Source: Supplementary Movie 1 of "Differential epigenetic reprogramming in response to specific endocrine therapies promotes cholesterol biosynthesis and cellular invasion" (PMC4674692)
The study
The authors work with MCF7, an oestrogen receptor alpha-positive human breast cancer cell line, and lines derived from it by chronic exposure to endocrine therapies (tamoxifen, Fulvestrant, or long-term oestrogen deprivation, which mimics aromatase inhibitor treatment). They compare gene regulation and cell behaviour between the lines.

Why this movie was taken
It shows the parental, non-resistant MCF7 cells in the 3D invasion (organoid) assay; companion movies show resistant lines. Cells are left in hanging drops (20 µl, about 5,000 cells each) for 5 days to form 3D bodies, which are then moved into 10 µl Matrigel drops, covered with medium and followed in real time. MCF7 cells are normally grown with 17-beta-estradiol. The image is a single grey-scale panel that looks like transmitted light; no fluorescent marker is described for this assay. The paper's measurements compare organoid area at day 2 with day 0, but the movie's frame interval and total duration are not stated. No clock or scale bar is visible in the frames seen.

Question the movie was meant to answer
How do organoids of parental MCF7 cells behave over time in Matrigel, in size, shape and outline, and do any cells move into the surrounding gel?

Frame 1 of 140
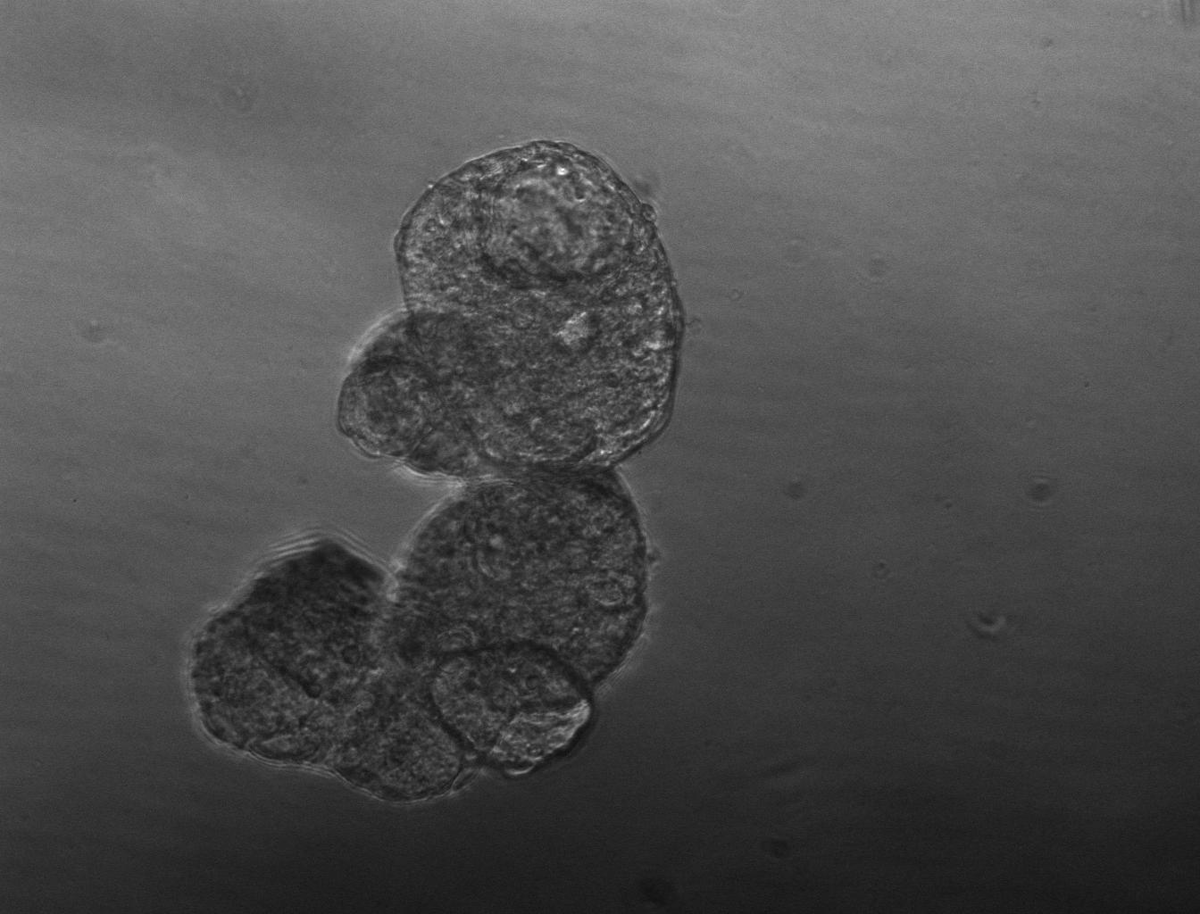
MCF7 cells are luminal breast cancer cells that keep much of their epithelial character: in other work they hold together through E-cadherin junctions anchored to cortical actin, and oestradiol acting through ERα drives their proliferation. Left without a substrate in a hanging drop, about 5,000 of them have only each other to adhere to, so they aggregate and compact into 3D bodies. Matrigel now surrounds them with a laminin- and collagen IV-rich matrix that integrins can bind. The experiment asks whether cell-cell cohesion holds the tissue together, or whether edge cells protrude, pull on the matrix and leave.

At the start, cohesion dominates. The cells form a chain of rounded lobes joined at narrow clefts, probably several aggregates that met and only partly fused, although some lobes may merely overlap in depth. Each lobe has a smooth, continuous border, as expected if junctions and cortical tension minimise exposed surface, and individual cells are hard to tell apart because thick, packed tissue scatters light. The rounded contours and paler patches inside could be small lumens, loosely packed regions or lobes lying at another depth; one image cannot decide. I see no strands or clearly detached cells in the surrounding gel, so this is a compact, non-invading baseline.

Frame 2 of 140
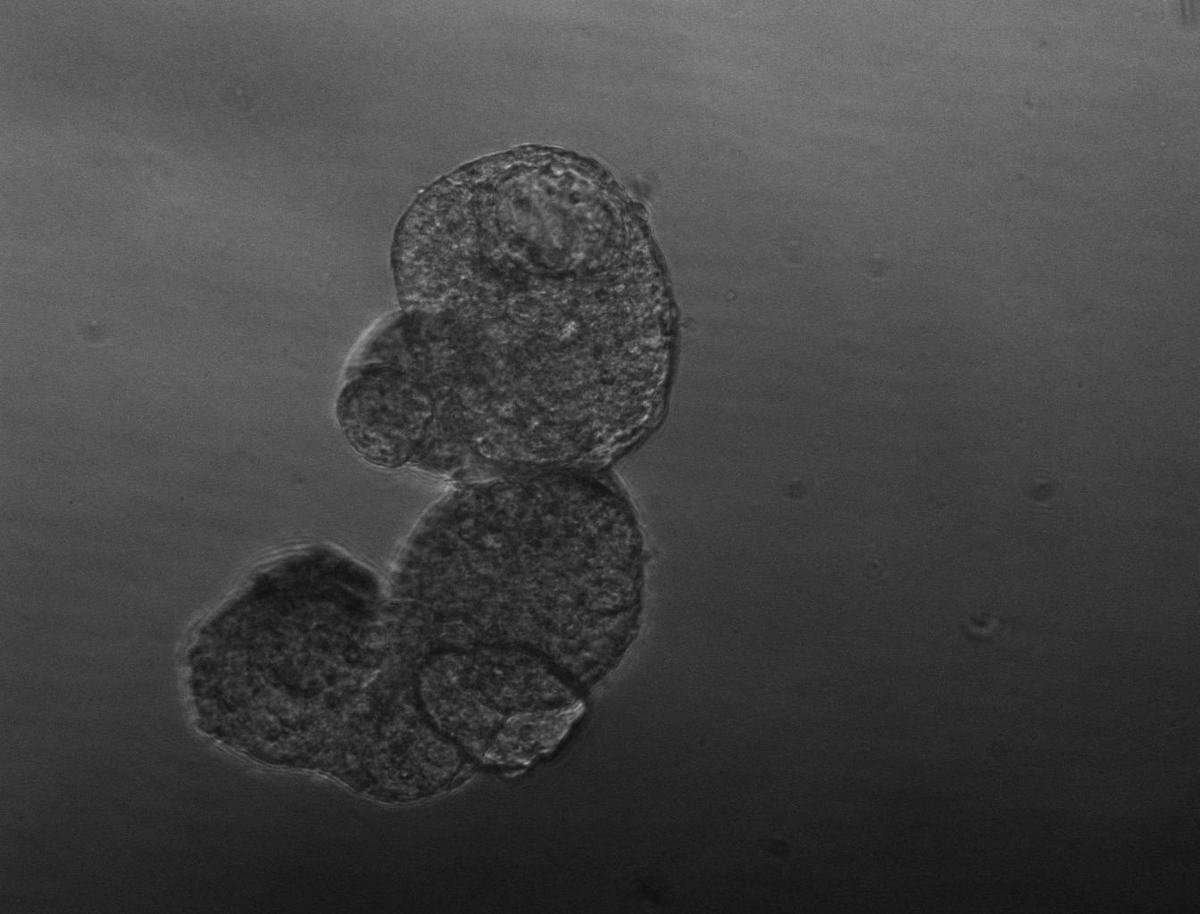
The MCF7 cells remain one cohesive tissue, but the lobes adjust their shapes slightly within it. The small side lobe now looks rounder and more sharply bounded against its large neighbour, and the peaked shoulder of the lobe at the far end of the chain is a little lower and blunter. Both changes fit cortical actomyosin tension and cell-cell adhesion rounding the tissue, with cells probably shifting past one another. The small shift of the tissue as a whole is about the size expected from sample drift, and a small focal change or tilt of a lobe could also sharpen these contours, so only the local changes of outline are candidates for real reshaping.

The oval pocket in the largest lobe persists with a clearer rim, favouring a real internal structure or an overlying lobe over random texture; a lumen remains unproven. The clefts have not closed, overall size is about the same, and I see no cell entering the matrix.

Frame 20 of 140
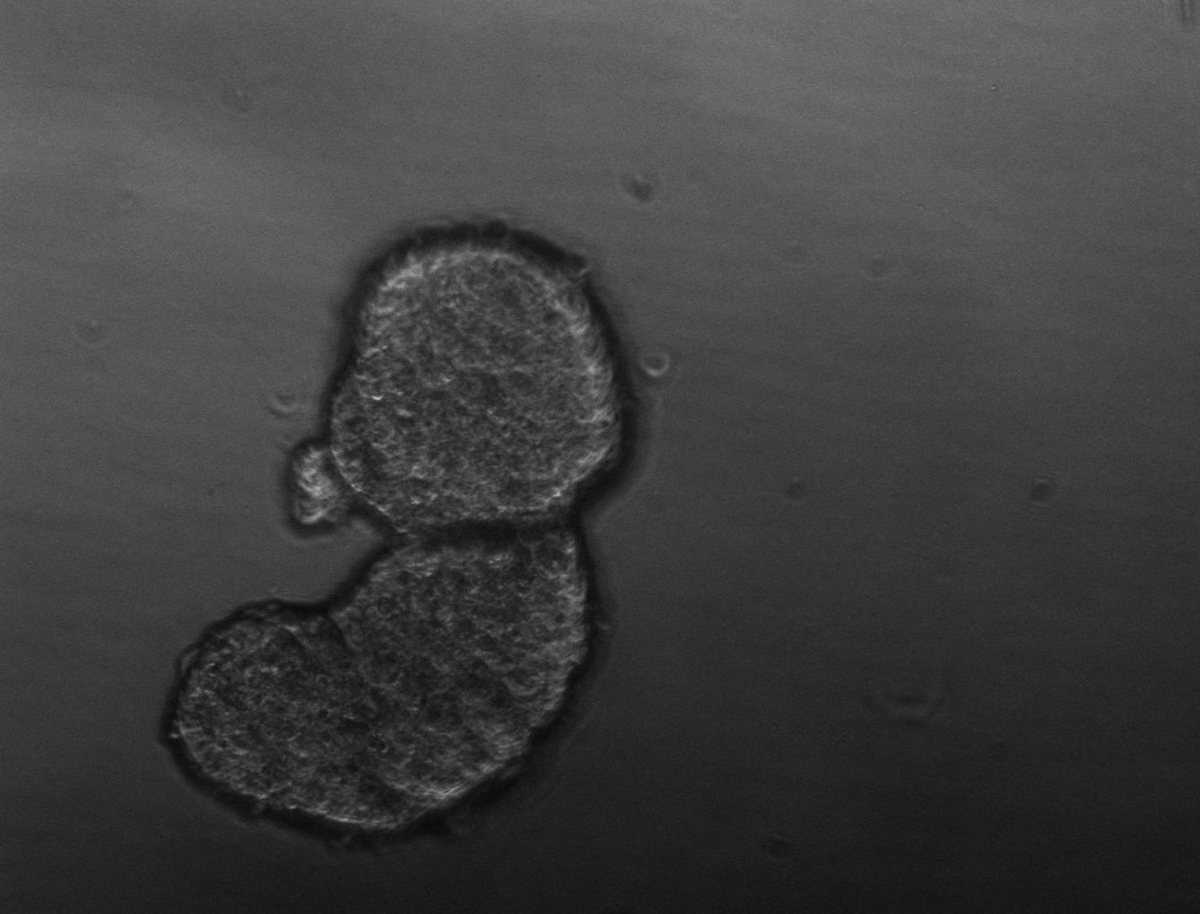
The MCF7 organoid is compacting and partly fusing, with cohesion still prevailing over dispersal. The two lower lobes merge into one bean-shaped body as their internal boundaries fade and their cleft grows shallower, and a smaller oval lobe that overlay their outer edge loses its outline and is taken in by about frame 14. The largest lobe shortens and rounds, takes in the broad shoulder beside it, and draws the small side lobe, first knobbly and then flattened, against its flank. Probably E-cadherin adhesion and cortical actomyosin tension act together here like surface tension, with cells rearranging to reduce exposed surface. The main cleft between upper and lower bodies persists, so fusion there lags.

The oval pocket vanished early, which weakens my reading of it as a stable internal structure; an overlying fold or lobe absorbed by the tissue fits better. The thick dark rim may mean the tissue has rounded up in depth, though a focus change could contribute. Overall length falls by roughly a twentieth while projected area stays about the same, which reflects compaction more than cell loss. The whole sample also drifts, and I see no cells or strands invading the matrix.

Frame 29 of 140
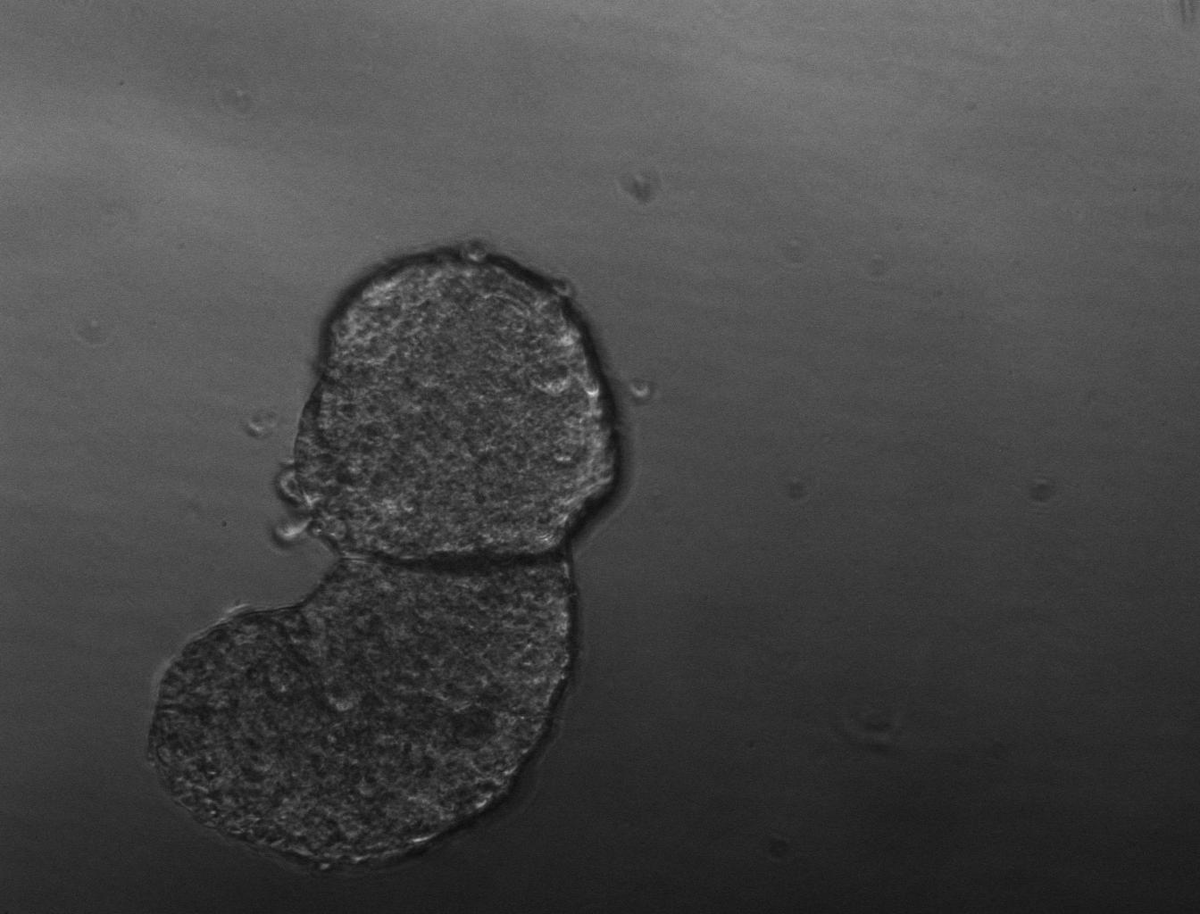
The MCF7 tissue keeps fusing and smoothing its outline. The side lobe is nearly incorporated: tissue now spans the gap to the flank of the upper body, leaving two small rounded bodies at the surface. The former seam in the lower body fades further, making it one broad, curved mass, while a narrower dark line still marks the junction with the upper body. Continued adhesion and cell rearrangement probably drive this merging, though the abrupt thinning of the dark rim suggests a focal shift that exaggerates it and makes apparent size unreliable.

The bodies at the flank and crown could be loosely attached or extruded, possibly dying, cells; they stay at the surface, and I see no strands entering the matrix. Fine specks scattered through the field shift the same way as the organoid, so most of its displacement is drift of the whole sample. The specks that never move are probably dirt in the light path and say nothing about the gel.

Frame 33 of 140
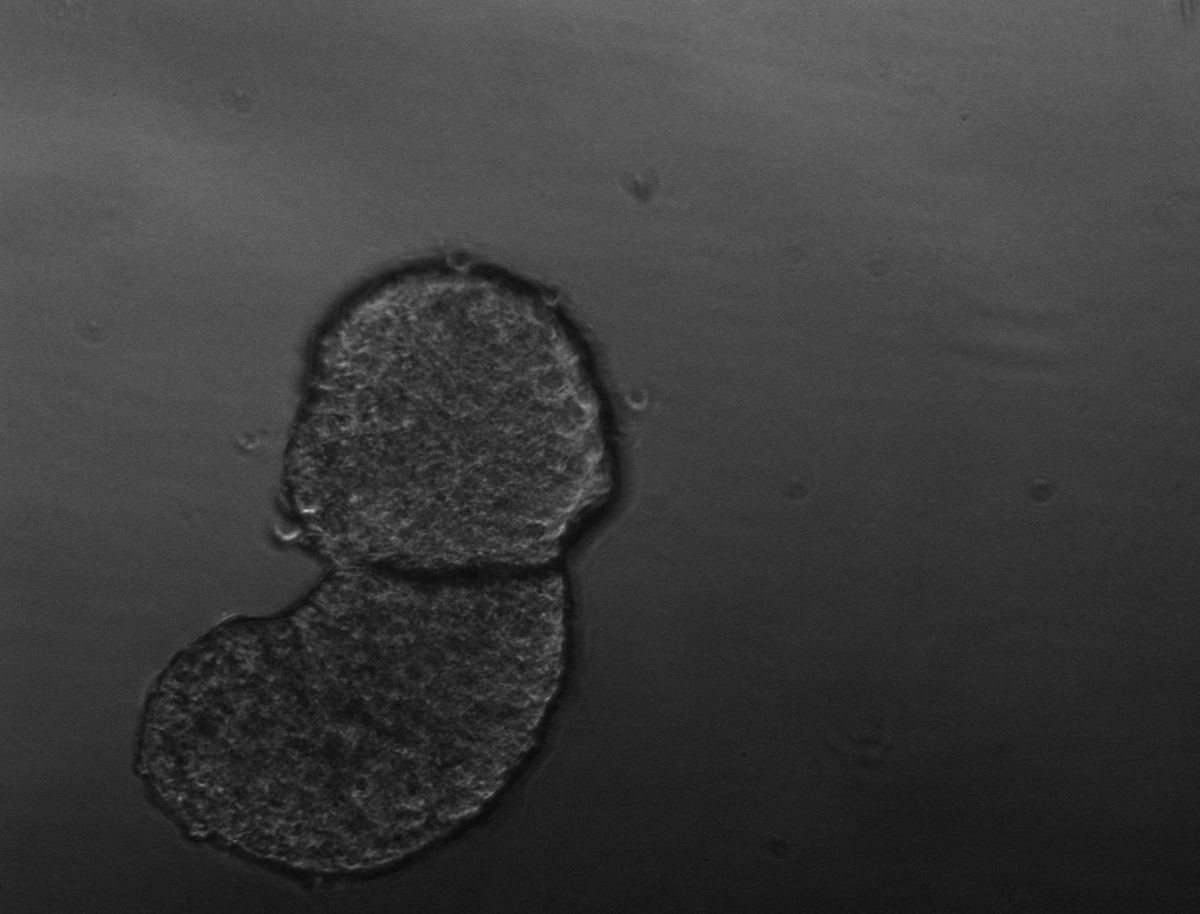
The side lobe is finishing its incorporation into the upper MCF7 body. The upper of the two small bodies on that flank progressively flattens and is no longer distinct, while the lower persists as a shrinking cap, and the step beside them gives way to a more continuous border. Cells there probably gain new neighbours and settle into the surface, so this favours attached living cells over shed debris for the one that vanished, although it may have slipped out of focus. In the lower body, the last trace of the internal seam fades, consistent with its two lobes becoming one tissue.

The junction between upper and lower bodies stays sharp and dark, but it is not idle: the neck there widens by roughly 7%, so the bodies adhere along more of their surfaces while the boundary between them persists. Such a lag could arise if the bodies touch at different depths or resist intermixing. Overall length barely changes, so I see no clear growth; the returning thick rim, probably focal, limits finer size comparisons. The gel remains free of strands or newly departing cells.

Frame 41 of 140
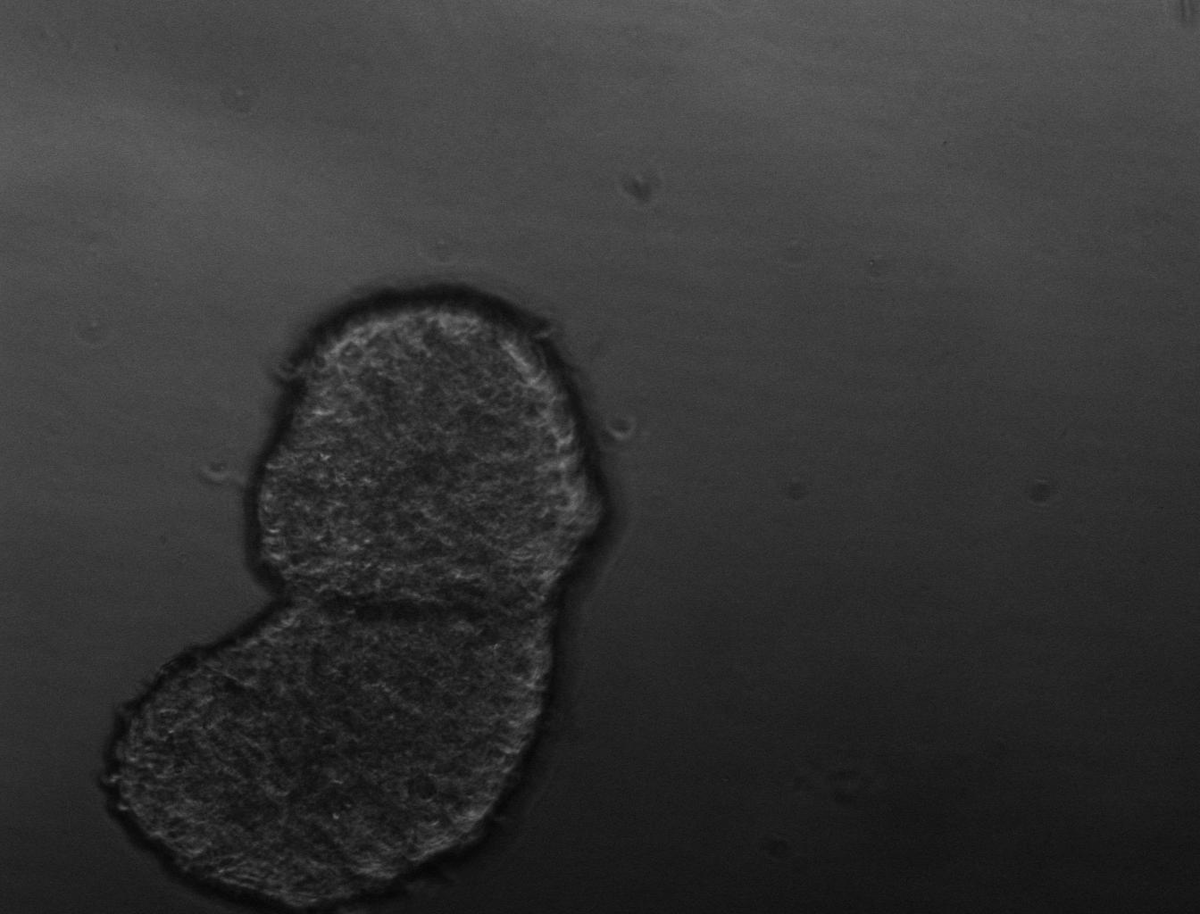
The two MCF7 bodies now lose part of the boundary between them. The dark line along their junction softens and breaks up, losing about a third of its contrast from frame 35 onward, while the neck widens by about a fifth and the notch at its outer edge becomes shallower. Surface cells have probably extended their adhesions across this contact and started to exchange neighbours. A focal shift may soften the seam, but the outer rim darkens while the seam fades and the neck widens in step, so focus alone is a weaker explanation.

The lower body straightens its concave flank, as tissue tension would favour, and the last small cap on the upper body's flank disappears, probably absorbed into the surface or lost from focus. Two specks flanking the upper body move apart progressively, each going outward relative to the drifting sample, so the tissue is probably pushing the nearby gel aside. Projected area is about a tenth larger than at frame 20, when the rim was similarly thick, which hints at growth or flattening on top of reshaping. Small knobs stud the lower tip, but no strands or cells enter the matrix.

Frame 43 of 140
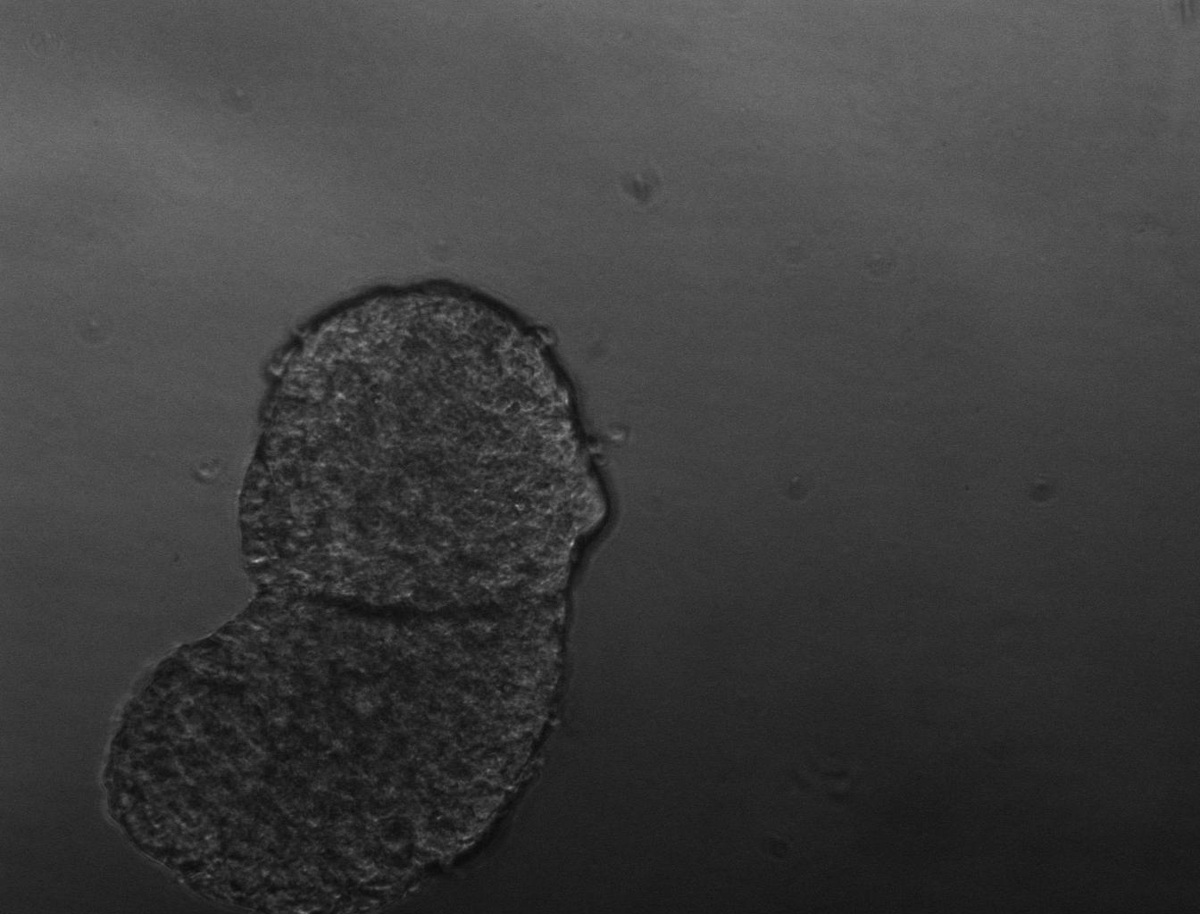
The MCF7 organoid remains two cohesive bodies in broad contact, and the boundary between them stays weakened. Their seam looks narrower and more continuous as the outer rim thins, but it is no darker than at frame 41 and far fainter than at frame 33, so the earlier fading was not just a loss of focus. Cells on either side have probably adhered across the contact without intermixing enough to erase the boundary. The neck keeps its width. The outer contour is nearly continuous across one end of the seam, while a notch remains at the other, consistent with uneven merging.

On the upper body's flank, a smooth dome becomes more distinct, already more pointed before the abrupt focal change. It may be a leftover of an incompletely absorbed lobe or a few cells bulging from the surface; its blunt, attached form gives no sign of an invasive strand. Small rounded bodies also stand out on both shoulders, so earlier disappearances need not mean absorption. Apparent widening of the upper body coincides with the rim change and cannot be read as growth, and no cells visibly enter the gel.

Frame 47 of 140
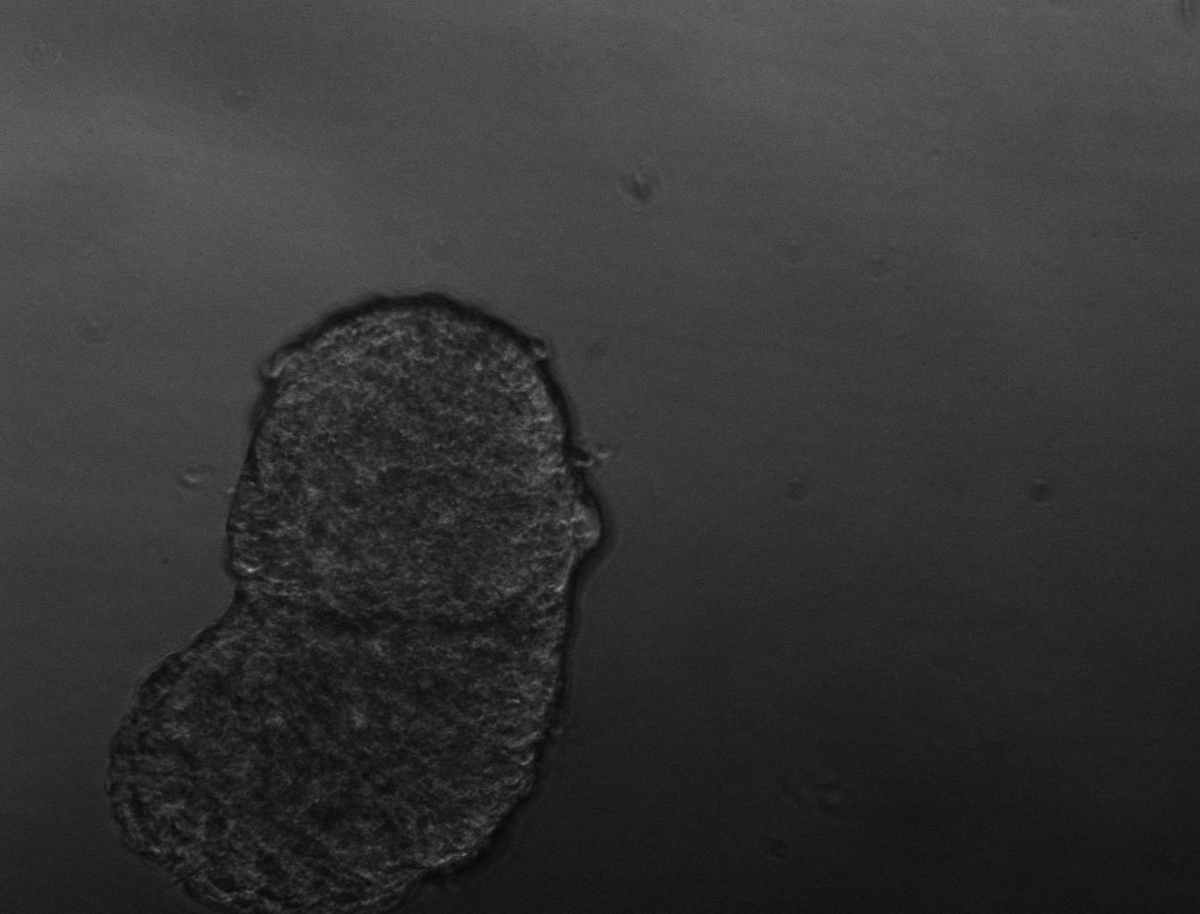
The two MCF7 bodies are extending their contact, and the stronger evidence is now the shape of the neck, which widens by nearly a tenth. The outer notch moves outward and becomes shallower, and once the drift of the whole sample is allowed for, the opposite side of the neck also moves outward. The crown settles toward the lower body, as expected if cell-cell adhesion pulls tissue into the neck and cortical tension shortens the exposed surface.

The seam also fades from a continuous line to a patchy shadow over these frames, continuing a decline under way since about frame 35. Because the flank's rim darkens as it did at frame 41, focus may contribute, and I cannot infer that cells have intermixed across the seam.

The flank dome stays attached and looks slightly blunter, without extending, which favours a residual bulge over invasion. The small body beside the flank with the notch moves outward a little more than the sample drifts, weakly supporting local gel displacement. I see no cells leaving, and the small shape changes do not show growth.

